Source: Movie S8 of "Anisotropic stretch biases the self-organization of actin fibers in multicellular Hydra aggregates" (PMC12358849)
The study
The authors dissociate the body columns of adult Hydra vulgaris into cells, let the cells re-aggregate and regenerate, and follow how actin fibres become organised. They also change the physical constraints on the tissue (topology, geometry, stretch).

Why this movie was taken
It belongs to the geometry perturbation. Cells were centrifuged in a glass capillary of 200 µm inner diameter to make an elongated aggregate (a "sausage"), held in 2% agarose overnight, then freed at about 20 hours post-aggregation (hpa) and left free-floating in water. Single bright-field view, with no fluorescent marker; the tissue appears dark on a grey background. The line used (wild-type or LifeAct-GFP) is not stated for this movie. The printed clock gives hpa, from 29.00 to 92.69; 194 frames, so about 20 min apart if evenly spaced. Scale bar 500 µm.

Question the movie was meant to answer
What happens to the overall shape of an elongated aggregate once it is free of its mould, and what structures, if any, form on it, where and when?

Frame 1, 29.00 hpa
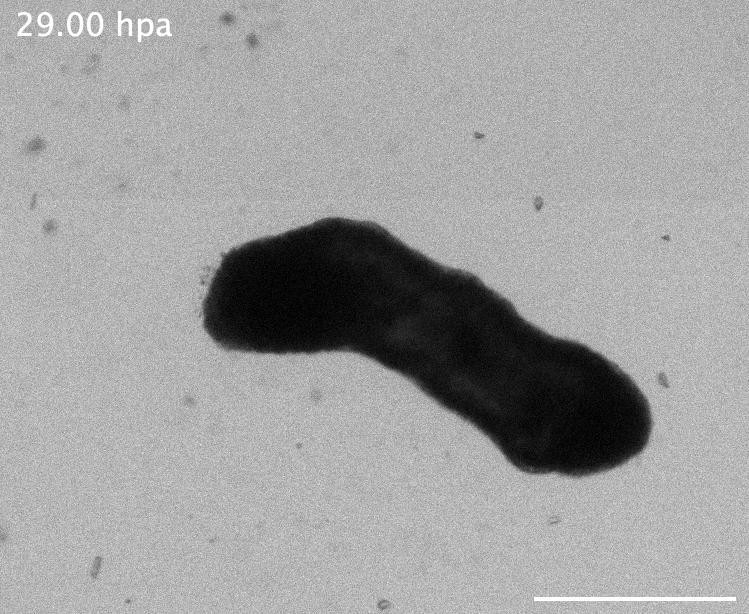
The aggregate is a body rebuilding itself from cells that have lost their original neighbours and their common body axis. In Hydra aggregates generally, ectodermal and endodermal epithelial cells sort into an outer and an inner layer, seal into a bilayer and enclose a fluid-filled lumen. Both layers are contractile: in the adult, basal actin fibres run along the body axis in the ectoderm and around it in the endoderm. Head organisers, sites of Wnt signalling, arise by self-organisation and later induce mouths and tentacles.

The experiment asks whether an elongated geometry imposed by the capillary persists and guides the new axis, or whether surface tension, active contraction and lumen pressure round the tissue up.

About nine hours after release, the aggregate is still a bent rod, roughly 1.2 mm long and 0.3 mm wide. It is thicker than the 200 µm bore, so it has probably already shortened and widened somewhat. Its mostly smooth, continuous outline fits a cohesive outer epithelium, with a few loose cells or debris at one end. The middle transmits slightly more light than the dense ends, perhaps where cavities are opening, though bright-field cannot confirm a lumen or show the fibres. No tentacle, mouth or foot is recognisable; both ends are blunt.

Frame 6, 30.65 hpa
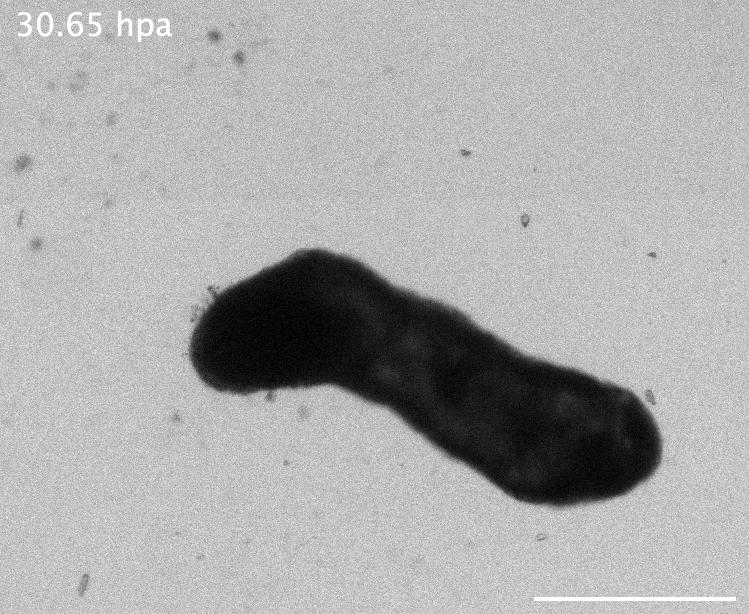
The aggregate holds its elongated shape while the tissue flexes. One arm swings away from the straighter line and back between successive time points, yet end-to-end length stays near 1.2 mm, so there is no sign of rounding up over these 100 minutes. Reversible bending suggests that the epithelial cells already contract unevenly around the body, although a free-floating aggregate could also be rolled by water movement.

The arm without the loose cells is also becoming less opaque. Pale patches, at first mostly in the middle, now reach close to its tip, and its waist has become less distinct. The opposite end stays uniformly dark, so the slightly brighter illumination cannot be the whole explanation. Probably fluid-filled spaces are opening or joining as the cells sort into two layers, but rolling could also bring thinner regions into view. A few loose cells still cling to the dark end, and neither end has formed a recognisable head structure.

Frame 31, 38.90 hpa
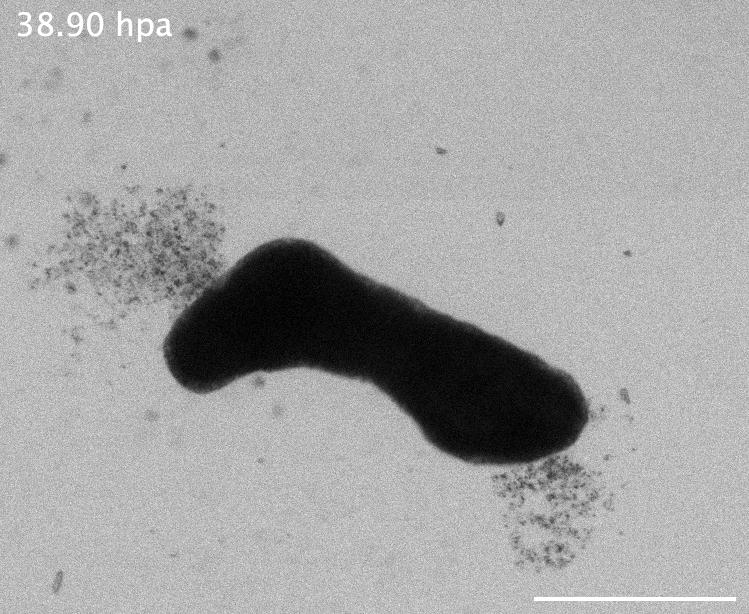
The aggregate is discharging cells and debris from two local sites, probably clearing its interior through temporary openings in the epithelium. The first material scatters from the end that carried loose cells by 31.31 hpa; denser puffs follow by 32.30 and 32.96, then the cloud changes little. The opposite end sheds a small tuft by about 34.9 and a larger cloud from its nearby flank by 36.59, with another release by 37.91.

The body loses size in step with the first puffs. Its length falls from 1.2 to 1.1 mm by 31.31 and to 1.0 mm by 32.96, and its projected area drops by about a quarter, while most pale patches disappear. Illumination was no dimmer then, so the darkening is real and fits fluid-filled spaces emptying as the tissue contracts. In other Hydra tissue pieces, swelling ends when both epithelial layers rupture and release fluid (PMC11925399). Surface shedding of dying cells remains an alternative, since no opening is resolved. A pale swelling shows briefly in mid-body during the second discharge, so some fluid remains.

The bent rod persists, with no tentacle or mouth yet recognisable.

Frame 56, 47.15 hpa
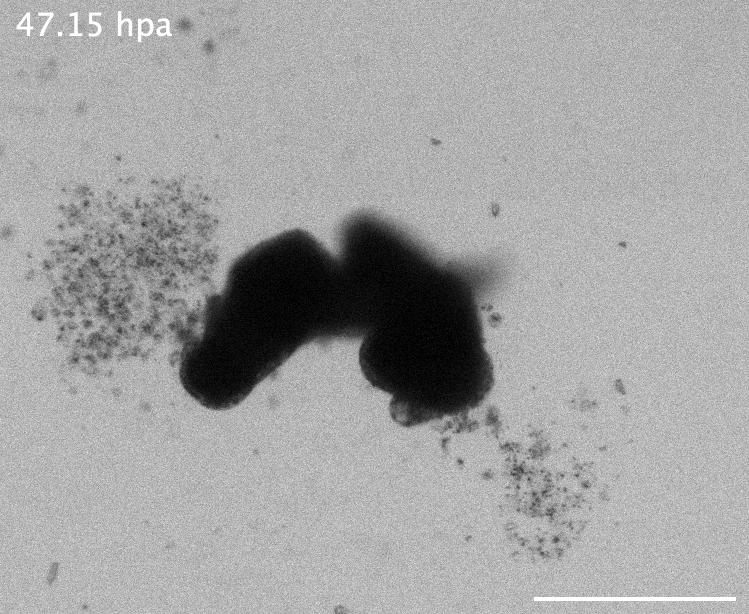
The aggregate slowly refills one arm, then contracts and buckles abruptly. Until about 46.2 hpa it remains a bent rod about 1 mm long. The arm beside the later debris cloud becomes rounder and pale areas reappear in it from about 44.5, as expected if fluid is inflating its cavity again. It is fullest at 46.49, a pale-centred ball over 0.36 mm wide, set off from the mid-body by a narrower waist.

Within the next 20 minutes this ball shrinks and turns opaque, the cloud at the opposite end expands, and the end-to-end span falls to about 0.85 mm. By 47.15 the span is below 0.8 mm and projected area has dropped by about a quarter since 46.16. The arm is now creased, has pulled back from its old debris, and part of it rises out of focus. Fresh clumps trail from its tip beside a small translucent bulge. Probably the epithelial muscle fibres contracted strongly and drove fluid and cells out through one or more ruptures. Contraction could have caused the leak or followed it; no opening is visible.

The blurred projection on the raised flank could be tissue or expelled material, so I would not call it a tentacle. Whether this fold relaxes will show if the shape change is lasting.

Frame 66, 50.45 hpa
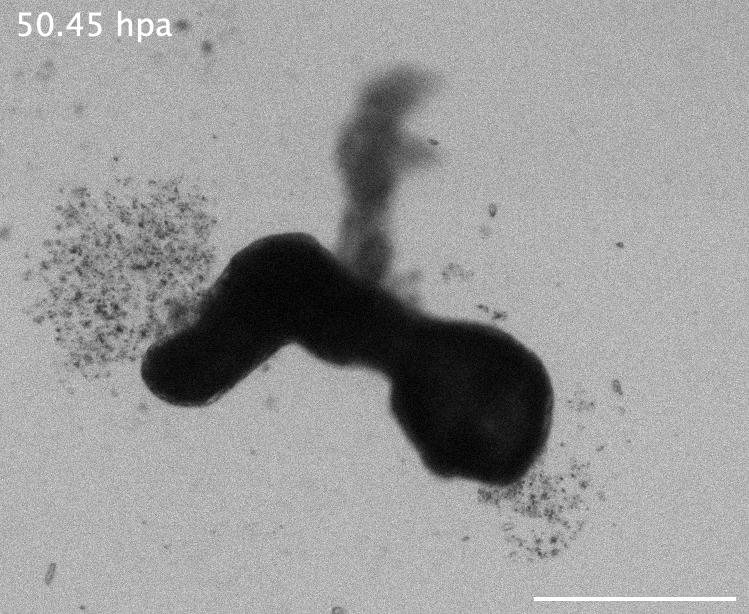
The aggregate relaxes from its fold, expels a large amount of material from its middle, then reinflates one arm. The end-to-end span returns from below 0.8 to about 1 mm, so the buckling was a reversible contraction, not lasting rounding.

At 47.48 hpa a dark, blurred mass lifts off the mid-body flank, and by 47.81 it is a lumpy, translucent strand about 0.5 mm long. It swings over by 48.14, then stands away from the body and stays attached. Such rapid appearance and loose texture suggest dead cells and debris held together by mucus, pushed out as the muscle fibres squeezed the interior; a tentacle would grow more slowly. The blurred projection seen earlier was probably the start of this discharge, though out-of-focus blur hides any opening.

From about 49 the arm beyond the strand swells, reaching about 0.36 mm wide, and faint pale areas return. Its wall has probably resealed enough for fluid to accumulate. A narrower middle separates it from the slender opposite arm, so inflation is uneven, perhaps because the cavities are incompletely joined.

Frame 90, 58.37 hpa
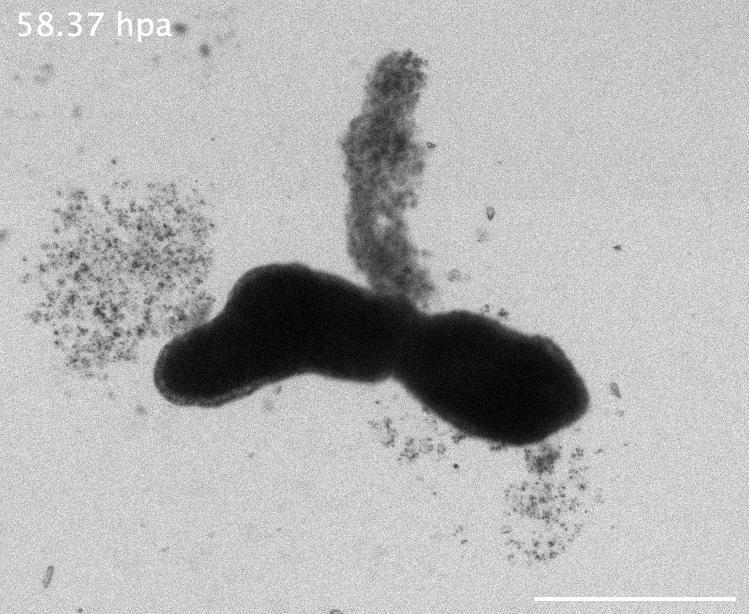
The aggregate keeps its elongated form while its swollen arm twice rounds up and re-extends, ending as a slimmer spindle with a more pointed tip. At 54.74 hpa the arm bunches into a ball about 0.34 mm wide, the body bends and the mid-body leaves focus; by 55.73 the arm has lengthened to about 0.29 mm wide and swung into line. A second, stronger episode at 57.71-58.04 shortens the span from 1.05 to 0.93 mm, and by 58.37 the arm is a spindle about 0.27 mm wide. Rounding and re-extension within 20 to 60 minutes fit contraction and relaxation of lengthwise muscle fibres, although tilting toward the viewer could foreshorten the arm too.

Beneath these reversals the arm has thinned since 50.45, when it was about 0.36 mm wide. It has probably lost fluid through a small leak or into the rest of the body; a denser clump at its tip suits a leak. The shallow neck sharpens into a cleft, perhaps through circumferential tension, although bending may also have folded the tissue. A thin, paler rim along parts of the surface is probably the ectoderm.

The strand comes into focus as loose granules with gaps and a fraying base, which strengthens its reading as expelled debris. A slight bump near the spindle's tip is too indistinct to call a tentacle.

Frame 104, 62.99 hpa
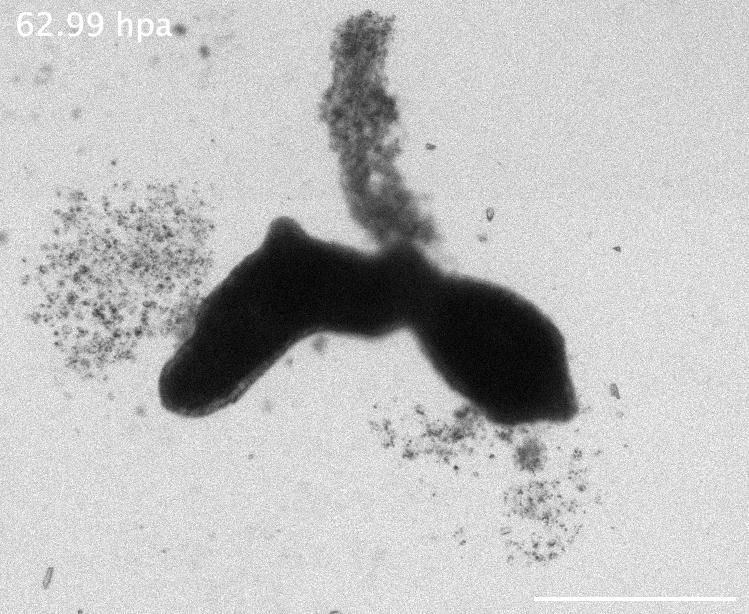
The aggregate keeps flexing while, probably, its first head structure begins to form on the side of the body. On the outer bend of the slender arm, the rounded shoulder sharpens by 59.03 hpa and carries a small knob from about 60.02. When the body straightens at 62.33 the knob flattens to a slight bump, then stands out clearly at 62.99, roughly 80 µm wide. Bending evidently exaggerates it, but its recurrence at the same place suggests more than a fold. It could be an early tentacle bud, induced by a nearby Wnt-signalling organiser; only steady outgrowth would settle this.

The spindle's tip also forms a small corner in several frames, but its shape varies too much with posture to identify. The cone at the strand's base flattens when the body straightens, so it is probably wall raised by bending. End-to-end span swings between about 0.95 and 1.1 mm, consistent with reversible contraction without lasting rounding.

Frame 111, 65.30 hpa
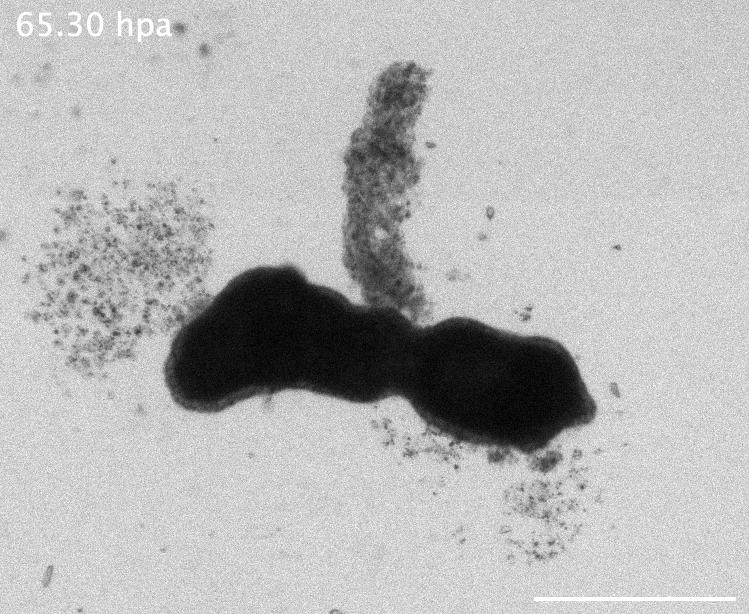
The aggregate straightens in two quick steps, and the second includes a contraction of the slender arm. By 63.32 hpa the sharp bend has partly opened, then the posture changes little until 64.97. At 65.30 the slender arm is shorter and thicker, near 0.3 mm across, while the end-to-end span stays about 1.05 mm. Shortening with thickening fits contraction of lengthwise muscle fibres in an arm that keeps most of its volume, although a roll could contribute.

The shoulder knob stays in place through 64.97 but does not lengthen steadily, and flattens to a low bump as the arm contracts. Its persistence still suggests local tissue organisation, but a tentacle bud remains unproven.

The spindle's tip, a corner before, becomes more pointed and ends as a small nub with indented flanks, roughly 80 µm wide. This could be a second early head outgrowth or tissue pinched by contraction. The neck between the arms persists through both movements, so it is not just a product of the sharp bend.

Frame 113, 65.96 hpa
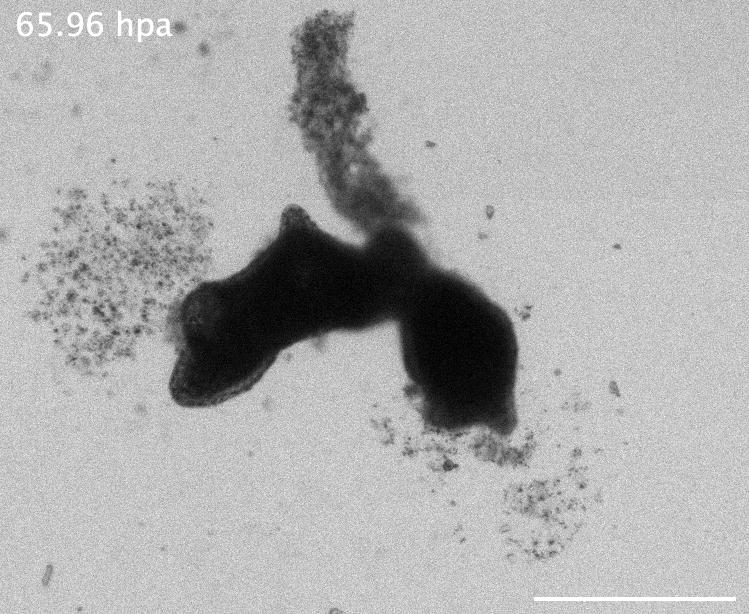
The aggregate folds sharply at its neck, probably through uneven contraction of the epithelium, and the knob on its flank now looks much more like a tentacle bud. Little moves until 65.63 hpa; then the spindle arm swings down and the mid-body lifts, carrying the debris strand with it and blurring as it leaves focus. The end-to-end span falls from about 1.05 to 0.85 mm, mostly by bending. The slender arm also narrows from about 0.29 to 0.27 mm, so its thickening was reversible, although rotation could contribute.

The shoulder knob, already slightly higher at 65.63, now projects about 90 µm as a rounded cone with concave flanks. The main bend lies at the neck, so folding there does not readily explain it. A speckled, faintly translucent lobe also bulges beside the slender arm's tip within this single interval. The same flank wrinkled in the folds at 60.02 and 61.34, so this lobe is more likely a contraction fold or material being pushed out than a second bud. No mouth is visible. The spindle's nub also persists, which argues against a passing pinch.

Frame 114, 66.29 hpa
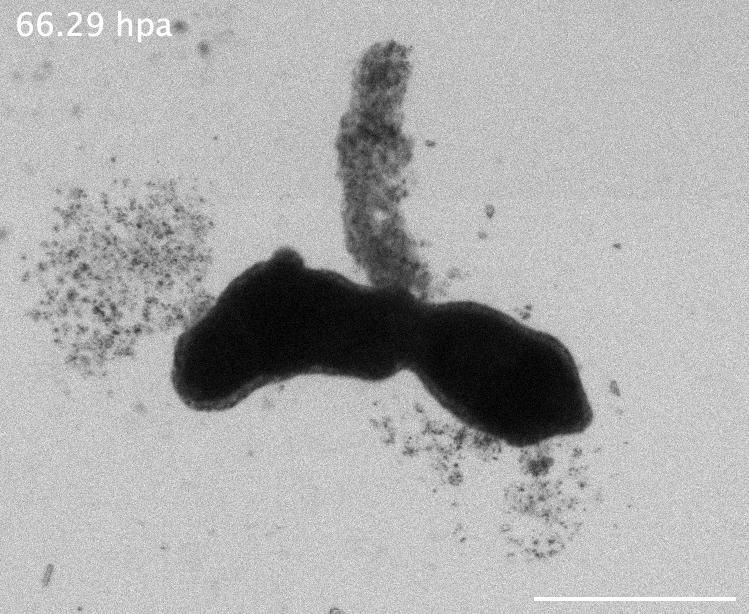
The aggregate reverses its fold within about 20 minutes, so the bend at the neck was another transient contraction and not lasting rounding. The spindle arm swings back out, the raised mid-body returns to focus, and the end-to-end span recovers from about 0.85 to 1.05 mm. The neck stays narrow, just under 0.2 mm, after unfolding. It is probably a real constriction between the arms, though bright-field cannot tell whether their cavities connect.

The shoulder knob remains in place but shortens to a rounded bump projecting only about 40 µm, while the slender arm beneath it thickens slightly. Such quick retraction could be contraction of a small tentacle bud or a change in viewing angle, so the earlier 90 µm projection was not simply growth. The second bump beside that arm's tip is no longer in profile, and the spindle's nub is reduced to a blunt corner. A head region therefore remains possible but unproven.

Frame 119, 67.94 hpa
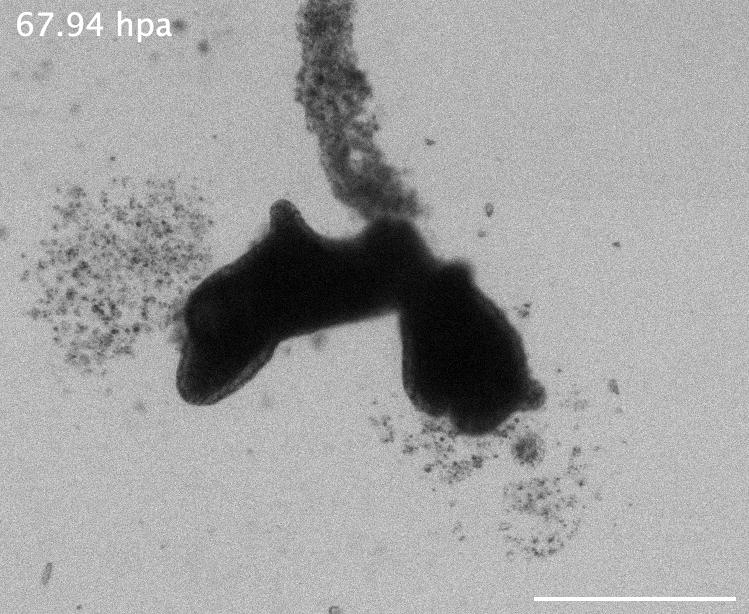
The aggregate folds again at its neck, and its outgrowths now fit tentacle buds better than passing creases. Until 67.61 hpa the posture changes little, yet the shoulder knob rises from about 40 to roughly 70 µm, so bending alone does not explain its extension. By 67.94 it is a slimmer finger, about 100 µm long. Such quick lengthening is probably re-extension of a small contractile bud, helped by the changed view, more than growth.

The fold itself takes one interval: the spindle arm swings down, the mid-body lifts with the debris strand, and the span drops from about 1.05 to 0.9 mm. This repeats the earlier reversible fold, probably through uneven epithelial contraction at the narrow neck.

The spindle's end now shows a distinct rounded nub, about 60 µm wide, and shallower lobes beside it. Several outgrowths there could mark a second head region, well away from the shoulder knob, though contraction may be puckering the wall. A blurred bump near the neck could be a fold or another bud. No mouth is visible.

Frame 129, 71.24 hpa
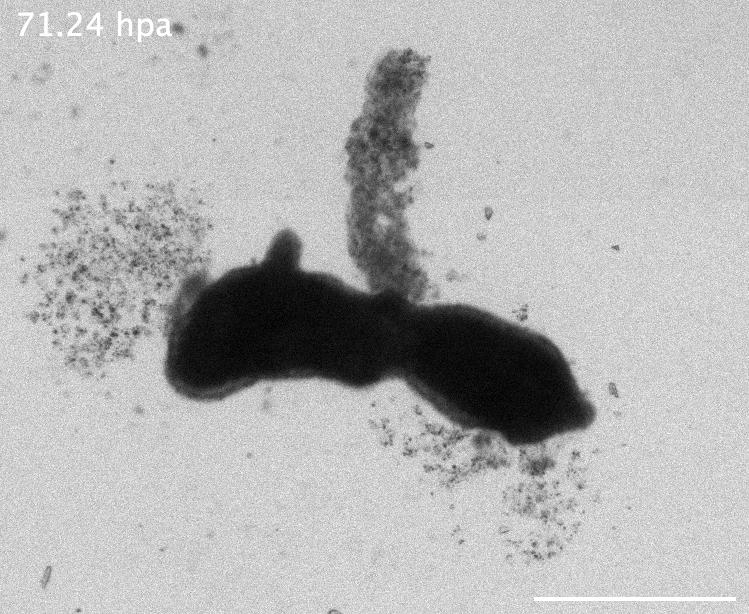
The side outgrowth now behaves like a real, contractile tentacle bud: it is drawn in, re-extends within 20 minutes, and then persists through straight and folded postures alike. At 68.27 hpa the strand-bearing mid-body returns toward focus, the bud sinks to a bump about 30 µm high, and the spindle's nub is only a corner. By 68.60 the bud is a blunt finger about 120 µm long. A change of view may contribute, but shortening together with a distant outgrowth fits a contraction of the whole body.

The body extends by 69.59, folds sharply at its neck at 69.92, with the span cut from about 1.05 to 0.88 mm, reopens at 70.25, folds partly at 70.58 and is straight at 71.24. The bud remains a finger of roughly 80 to 120 µm through all of this, so bending cannot account for it. It shows no clear net growth, and no mouth is visible.

The nub at the spindle's end returns and stands out most when the arm folds. The lobes beside it smooth out as the arm extends, so they were probably contraction puckers. The blurred bump near the neck is gone by 68.60 and was more likely a fold than a bud. A translucent flap beside the slender arm's tip may be clinging debris. The neck and elongated form persist.

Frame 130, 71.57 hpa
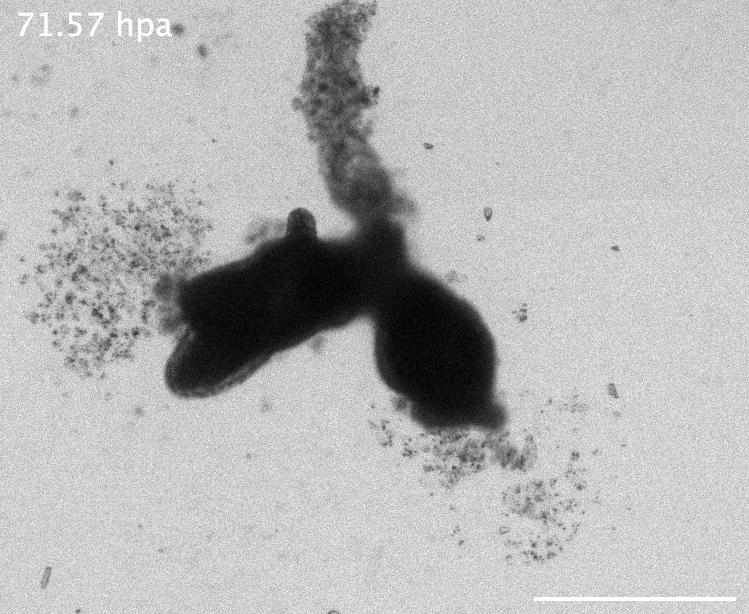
The aggregate folds again at its neck within 20 minutes, the fourth such hinge-like bend since 65.96 hpa, cutting the span from about 1.05 to 0.87 mm. The spindle arm swings down, and the mid-body lifts out of focus with the debris strand. The spindle's outline shortens but stays about 280 µm wide, and lobes reappear beside its nub. Shortening without widening fits an arm tilting out of the plane as the neck bends, with some contraction puckering its end.

The tentacle bud keeps its parallel sides and rounded tip through the fold, projecting about 80 µm. It is paler than the body, as a thin tentacle would be, but shows no clear growth.

The slender arm's end now divides at a notch: a rounded, thin-rimmed lobe, about 100 µm long, remains in place while the tissue beside it draws back. A similar notch formed in the folds at 65.96 and 69.92, so this is probably a contraction fold. The nearby translucent flap now looks lumpy and loose, so it is more likely debris than a bud.

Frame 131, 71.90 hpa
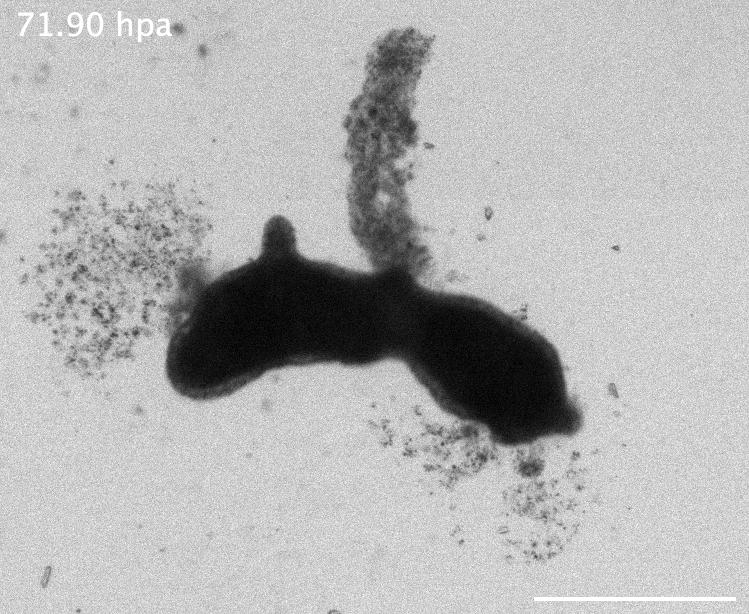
The aggregate unfolds within one interval, so this bend at its neck was also a transient contraction, probably muscular, with no lasting rounding. The spindle arm swings back out, the mid-body returns to focus, and the end-to-end span recovers from about 0.87 to just over 1 mm. The spindle lengthens in outline but stays about 280 µm wide, so it mostly levels out again and need not have relaxed much itself.

The notch at the slender arm's end disappears and leaves one smooth, rounded tip. The lobe seen there was therefore probably a contraction fold, not a second outgrowth.

The tentacle bud remains at the same site and projects about 100 µm, up from 80, with a broader base. This only restores its earlier length, so it fits re-extension or a changed view better than growth. The spindle's nub persists while its neighbouring lobes flatten, keeping it a candidate second outgrowth. No mouth is visible.

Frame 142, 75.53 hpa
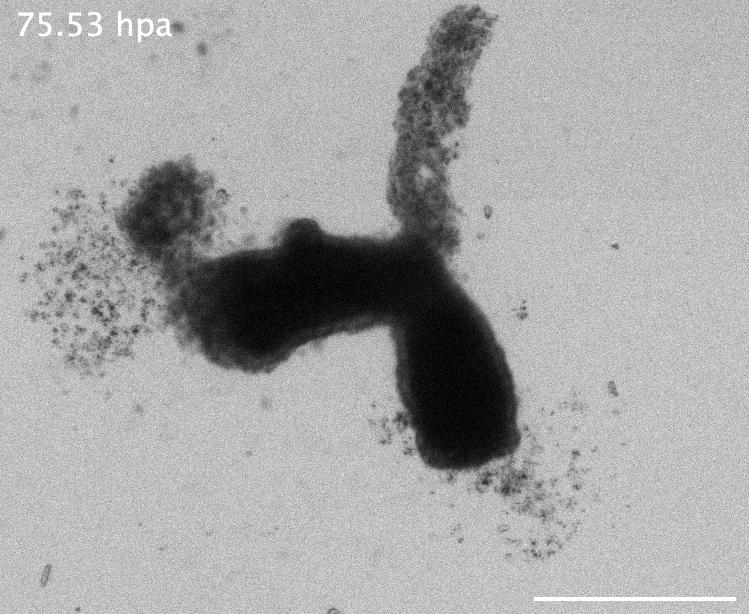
The aggregate folds twice at its neck and, between the folds, expels another mass of material beside the slender arm's tip. It bends to about 0.9 mm at 72.23 hpa and is straight again by 72.56, with both buds still in place. Until 73.22 only a small clump sits beside the slender arm's end; by 73.55 a compact, smooth-edged ball about 165 µm wide stands there, joined to the same spot by loose material. It then loosens into a granular cloud, so it is probably dead cells and mucus rather than a bud. The body was straight when the ball appeared, but the 20-minute interval could hide a brief contraction that forced it out. Discharge again at this end suggests a weak or reopening site in the wall, though no opening is visible. The translucent flap noted there earlier was therefore probably debris too.

By 75.53 the spindle has swung down, shortening the span from just over 1 to about 0.9 mm. The slender arm's end is now ragged and merges with a granular haze, from shedding cells, clinging discharge or defocus.

The tentacle bud is a finger of about 125 µm at 75.20, then shortens to a roughly 50 µm bump within one interval, probably by contraction or tilting. The spindle's nub persists through the first fold and shrinks to a corner only in this second one.

